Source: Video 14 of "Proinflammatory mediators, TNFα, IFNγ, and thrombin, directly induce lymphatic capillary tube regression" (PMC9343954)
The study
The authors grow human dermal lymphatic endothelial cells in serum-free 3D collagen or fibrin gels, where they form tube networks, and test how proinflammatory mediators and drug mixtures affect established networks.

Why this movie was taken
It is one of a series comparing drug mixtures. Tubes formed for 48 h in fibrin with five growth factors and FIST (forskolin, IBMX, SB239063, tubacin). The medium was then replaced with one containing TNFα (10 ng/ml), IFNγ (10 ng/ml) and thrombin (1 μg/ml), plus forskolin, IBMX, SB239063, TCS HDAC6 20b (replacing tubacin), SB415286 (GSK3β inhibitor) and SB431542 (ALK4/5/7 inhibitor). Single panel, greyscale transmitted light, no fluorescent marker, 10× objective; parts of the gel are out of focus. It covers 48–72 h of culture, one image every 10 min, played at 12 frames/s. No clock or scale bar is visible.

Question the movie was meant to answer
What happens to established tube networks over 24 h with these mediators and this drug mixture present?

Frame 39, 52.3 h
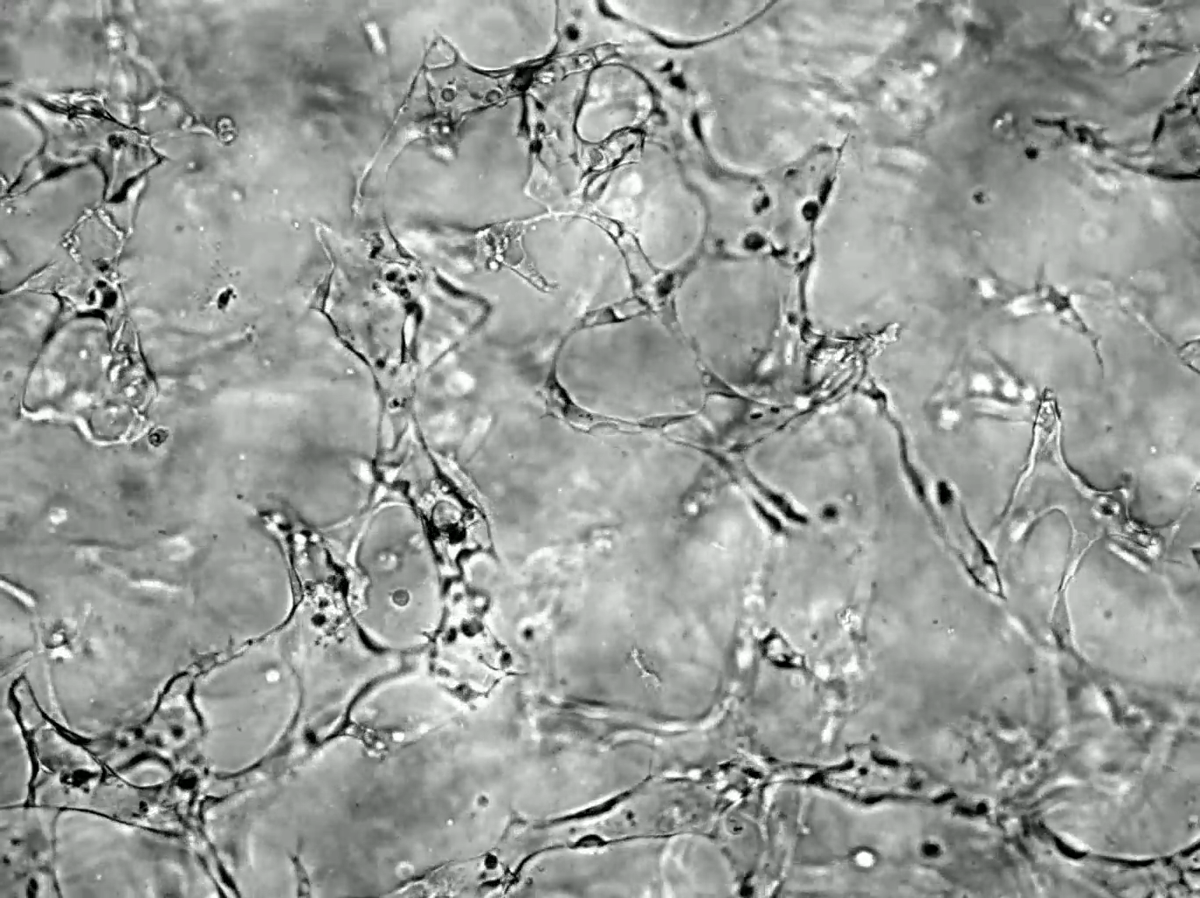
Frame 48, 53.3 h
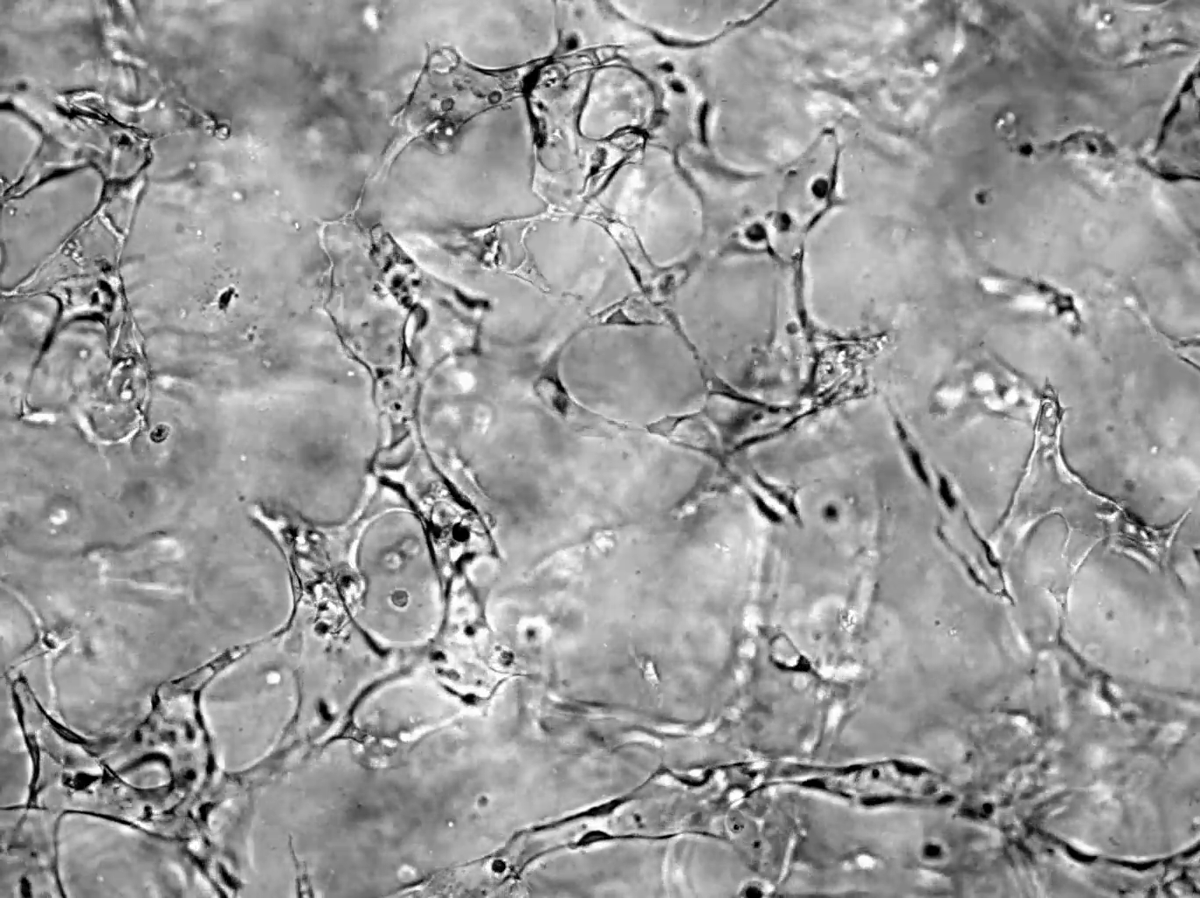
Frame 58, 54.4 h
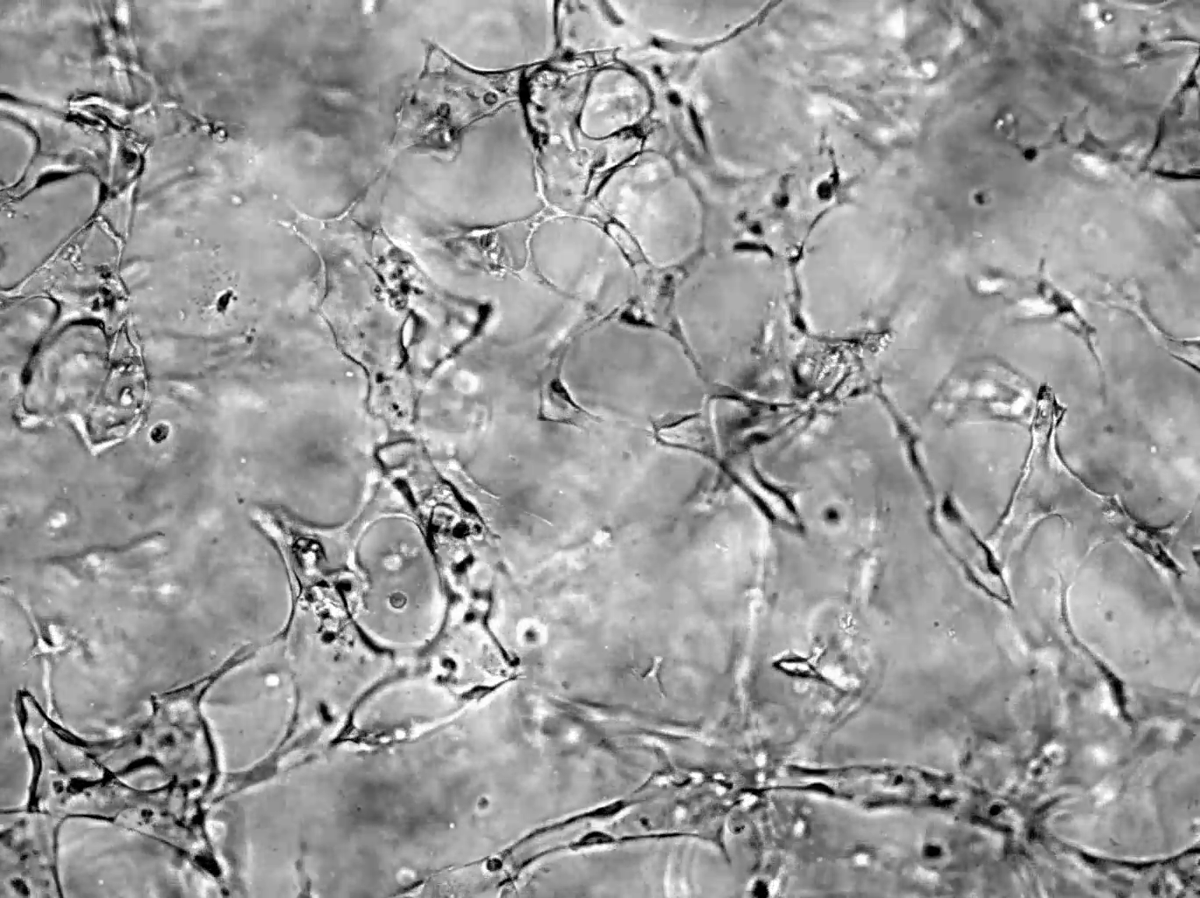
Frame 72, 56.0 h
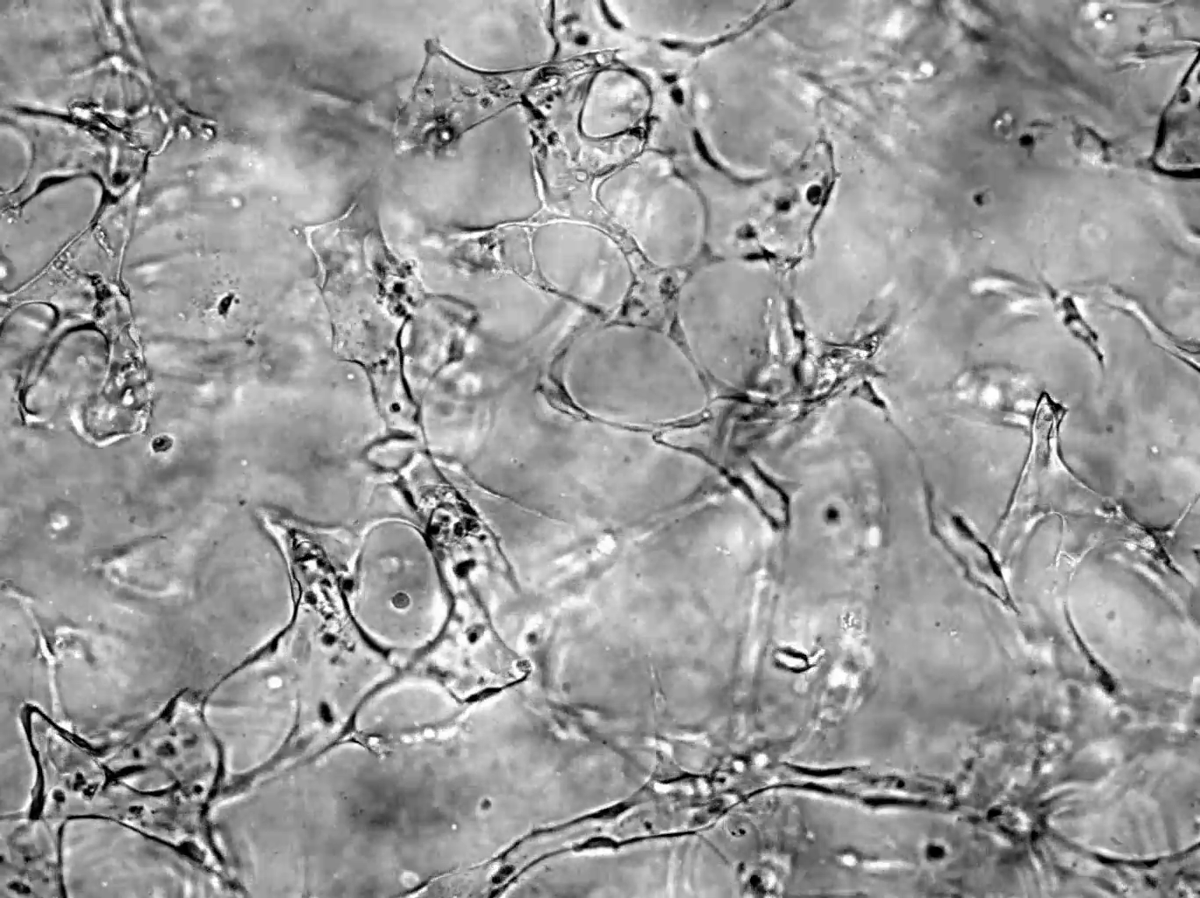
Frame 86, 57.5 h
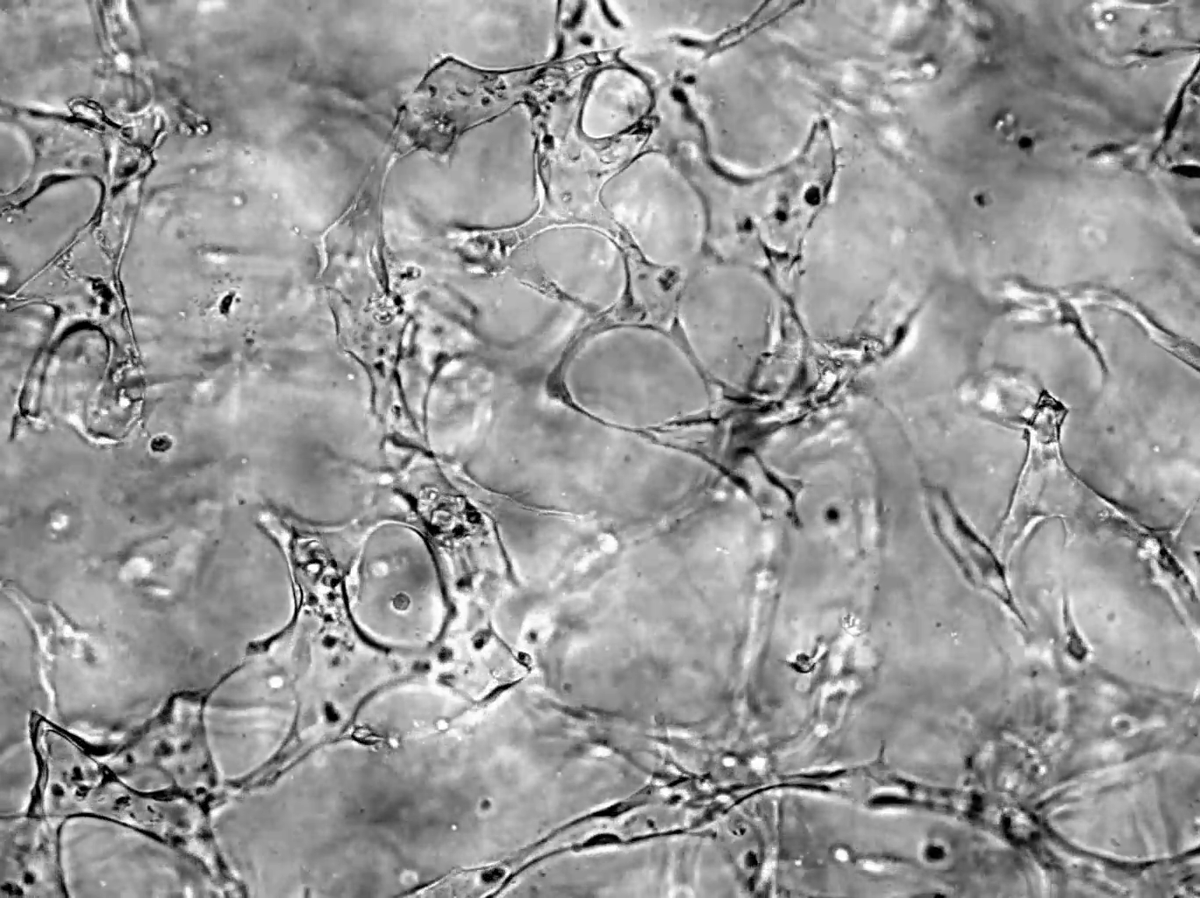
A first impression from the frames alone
The ring keeps its shape after its lower wall breaks. Seen: the lower wall thins, opens at about 53.7 h and is rejoined about an hour later. While it is broken, the cut ends draw back only a little, and the opening stays a smooth oval instead of spreading toward the gap. Known: a freely suspended cord under tension should recoil quickly when cut, and its neighbours should relax. Inference: the wall was probably not carrying the ring's load. Fibrin adhesions, a pre-shaped matrix wall or a very thin residual sheet may hold the opening. This weakens the notes' reading that tension exceeded adhesion, and offers a reason for repair in place: the ends never move far apart.

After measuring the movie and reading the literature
Ring mostly keeps shape while one wall fades
One thin side of a ring of lymphatic cells fades almost to nothing for about 50 minutes and is then redrawn in nearly the same place while most of the ring changes little, probably because the ring surrounds a solid plug of gel, although what holds it was not tested.

First, what could not be tested: recoil itself takes seconds and images are 10 minutes apart; no fast-recoil example was found as a positive control; fibrin and membrane are unlabelled and there is no z-stack. The cause of the stability is therefore inferred.

The ring, about 145 pixels wide, encloses fibrin gel bounded by thin lymphatic endothelial processes. In this one event its lower wall fades and returns: contrast is 35-39 grey levels before, 52 at frame 51, then 15, 10, 5, 15 and 8 across frames 52-58, and 40 by frame 61. That matches the reader's timing, about 53.7 to 54.7 h. Drift is below a pixel per frame and surroundings stay sharp.

Two parts need narrowing. 'Breaks' is stronger than the pixels allow: only 1 of 5 gap images is at background, and a faint line is visible at frames 57 and 60. 'Keeps its shape' is only roughly true. The left and upper-left walls stay put, and one speck in the gel below the wall moves less than a pixel. But the right spur retreats 20-25 pixels, the bottom outline bulges outward about 7 pixels, the right side moves in about 6, and the right node steps more than before.

The premise of a freely suspended cord does not apply. The cells were cast inside 5 mg/ml fibrin; tubes in such gels lie in channels they have cut, and endothelial cells remodel fibrin irreversibly. A gel plug largely keeping its outline is what this predicts. Of three wall losses examined, a gel marker stays within a pixel in two, this movie and Video 11. In Video 13 it stays within 3 pixels until frame 90, then shifts 8-10 as two openings slowly merge. The wall signal returns clearly in one of the three; in Video 11 the return may be another branch and later fades; in Video 13 the wall is not rebuilt. Videos 10 and 15 were viewed only as sampled frames, so no frequency follows.

The reader's suggestion that fibrin or a residual sheet holds the opening is thus the best-supported part. The stronger inference, that the wall bore no load, cannot be decided: a stiff gel would mask tension in a thin strand. The film neither weakens nor supports a tension-versus-adhesion account of the failure.

The passages read, Fig. 6 and the keyword-searched supplement do not describe the event. The nearest opened work is the guidance-tunnel review. What is left is the timing of a single lymphatic event: of modest interest, and expected for tubes grown in a solid gel.

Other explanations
(1) The wall never fully broke but thinned below contrast. For: signal above null in 4 of 5 gap images, faint line at f57 and f60, sharp line at f51 between weak frames. Against: f55 is at background and the right spur retreats about 20-25 px. About 30% as the whole explanation.
(2) The wall left the focal plane. For: structures lie at many depths, no z-stack. Against: both stubs, neighbouring walls and the speck stay sharp. About 8%.
(3) Low tension in the wall (first reader's inference; forskolin/IBMX may lower contractility). Compatible with the main explanation and not separable from it, because a stiff gel would mask tension. Against: spur retreat, outward bottom bulge and right-side shift hint at some change of load, or active retraction. Cannot be decided here.
(4) Compression exaggerates the fading: the codec makes near-copies and blurs faint lines, but cannot move the stubs. About 5% as sole cause.

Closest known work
PMC9441561 (opened by passages), nearest: review of closely related assays; tube formation makes matrix-free guidance tunnels in collagen or fibrin, within which networks can later migrate and remodel. Same: matrix holds the path. Differs: blood endothelium with pericytes; passages read do not describe one wall lost and rejoined. Left as new: only the timing of one such event in a lymphatic loop under mediators and this drug mixture.
PMC6472805 (opened by passages): HUVECs in fibrin cause substantial irreversible matrix remodelling within minutes to hours. Differs: dispersed cells, no tube breaks.
PMC6863948 (abstract opening only): in mouse cornea new sprouting is favoured over reuse of abandoned vessels; opposite emphasis.
PMC8484481 (abstract opening only): collagen fibres guide capillary regrowth in zebrafish fin.
PMC9343954: source paper; event not described in passages read.

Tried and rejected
Auto-detected patches around the ring: most lie on moving cells and jump by several pixels; one isolated speck was kept as the near-wall gel marker, so that evidence rests on a single speck of unknown depth. Wall templates often score 0.4-0.7; top and right ones are unreliable. A lower-left ring shows no such gap. A cord at right fades and returns on one side without a snap. The automatic Video 13 cusp finder jumped between rows, so persistence of the waist is by eye; only the side-edge column was used. One Video 13 null value was an outlier (33 at f78). No fast-recoil positive control was found. Scale in micrometres not assigned.

